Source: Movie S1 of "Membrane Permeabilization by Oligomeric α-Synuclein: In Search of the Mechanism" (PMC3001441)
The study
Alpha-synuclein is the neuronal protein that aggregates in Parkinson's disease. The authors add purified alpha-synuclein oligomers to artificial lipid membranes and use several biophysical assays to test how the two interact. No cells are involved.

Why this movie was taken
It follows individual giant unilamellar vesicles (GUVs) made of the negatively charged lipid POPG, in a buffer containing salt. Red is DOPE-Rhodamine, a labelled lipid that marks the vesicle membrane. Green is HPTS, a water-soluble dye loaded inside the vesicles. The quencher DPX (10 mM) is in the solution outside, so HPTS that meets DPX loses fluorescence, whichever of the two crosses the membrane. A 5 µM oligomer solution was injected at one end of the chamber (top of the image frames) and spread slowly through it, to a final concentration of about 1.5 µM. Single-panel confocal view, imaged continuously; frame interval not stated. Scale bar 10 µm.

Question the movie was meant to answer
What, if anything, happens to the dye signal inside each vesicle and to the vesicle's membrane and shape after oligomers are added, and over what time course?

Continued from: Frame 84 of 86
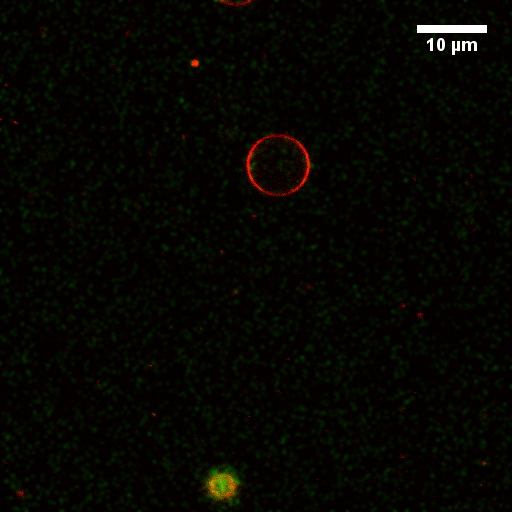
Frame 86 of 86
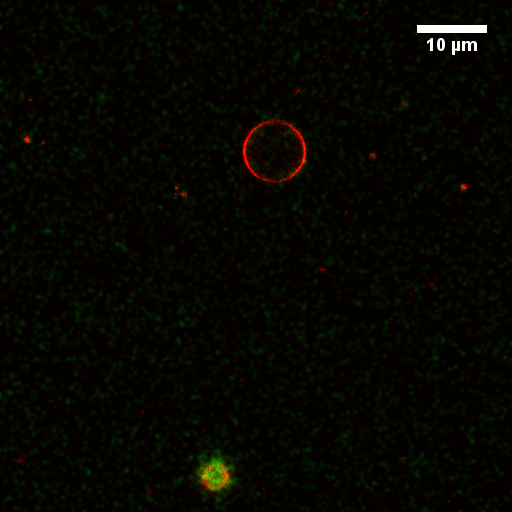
The second vesicle ends the movie leaky but structurally whole: over these two frames its lumen stays close to the outside HPTS level inside a smooth, round DOPE-Rhodamine membrane about 9 µm across. The third, smaller vesicle keeps its HPTS, and its rhodamine rim now encloses the dye a little more distinctly, which supports reading it as a sealed vesicle sectioned off its equator. Sealed and permeable membranes thus still coexist, so general bleaching or quenching does not explain the losses.

Flow carries both another 1.5–2 µm, and the first vesicle's edge passes out of the field.

Overall, two membranes each went through the same sequence: a modest brightening of the lumen, slow dimming and then abrupt loss of the barrier, about 25 frames apart and without lasting shape change. Oligomers opening local defects is the likely cause, but they are unlabelled and this movie has no oligomer-free control.

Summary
A POPG vesicle's bilayer keeps HPTS inside and DPX outside, so loss of HPTS signal reports a breached barrier, while DOPE-Rhodamine reports whether the membrane survives. Early on, flow or sample movement carried the vesicles (frames 1–4), then they drifted slowly back toward the injection side. Both large vesicles passed through the same sequence about 25 frames apart. The first, nearer the injection side, held steady HPTS to about frame 13, brightened by nearly 20% by frames 18–23, dimmed gradually from about frame 24 to roughly three quarters of its starting level at frame 42, then lost about four fifths of the remainder by frame 43. The second brightened by about 15% over frames 39–48, held a plateau to frame 53, dimmed from frame 54 to about 70% of its first level at frame 68, and collapsed over frames 69–70. A residue of a few percent faded over about five frames in each. Both kept a round, continuous membrane without lasting change in diameter (about 8 and 9 µm) for as long as they were followed. Smaller HPTS-containing bodies stayed bright, including one at frame 86. Oligomers probably bound the anionic bilayer and opened local defects that grew or multiplied, letting DPX in, HPTS out, or both. The frame interval is unknown, so these times are in frames only.

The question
The movie answers it partly. It shows clearly that each of two vesicles loses its HPTS signal slowly and then abruptly, while the membrane stays whole: the first is dark by frame 45, the second still has about 70% of its first signal at 68 and is dark by 73 through 86. No lasting budding, shrinkage or rupture was visible. A bright vesicle beside a dark one (45, 60) and a bright small vesicle at 86 argue against general bleaching. The opposite trends in the two vesicles over frames 39–42, with sharp rims and constant diameters, argue against focus. The movie cannot separate DPX entry from HPTS escape, give rates in seconds, or prove that oligomers were responsible, because they are unlabelled, only two vesicles were followed, and there is no oligomer-free control.

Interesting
1. The two sequences match closely: about 29–30 frames from the start of brightening to collapse in each, with the abrupt losses 26–27 frames apart and within about 6 µm of the same place in the field. The first vesicle was sealed there in frames 1–3, so the place itself is not the cause. This favours a shared trigger, such as drifting into a rising oligomer concentration, over purely chance failure, but there are only two examples. Labelled oligomers, imaged across many vesicles with known frame timing, would test it.

2. HPTS brightened before it dimmed. Diameter and rim hardly changed, so shrinkage or focus explains it poorly. HPTS also responds to pH (PMC9032885), so a small pH change before dye leakage is possible, as is relief of self-quenching; neither is shown. Ratiometric HPTS imaging, plus a pH-insensitive dye in the same lumen, would separate these. The abrupt loss after slow dimming suggests cooperative growth of defects, which dyes of several sizes could test.

3. Small HPTS-containing bodies, about 2 and 4–5 µm, stayed bright while larger vesicles failed. Later arrival is a poor explanation for the 2 µm body, which stayed nearer the injection side than the second vesicle, but remains possible for the other. Less membrane may offer fewer chances for a defect. Confidence is low with so few examples. Leakage time could be compared across vesicle sizes under uniform oligomer exposure.

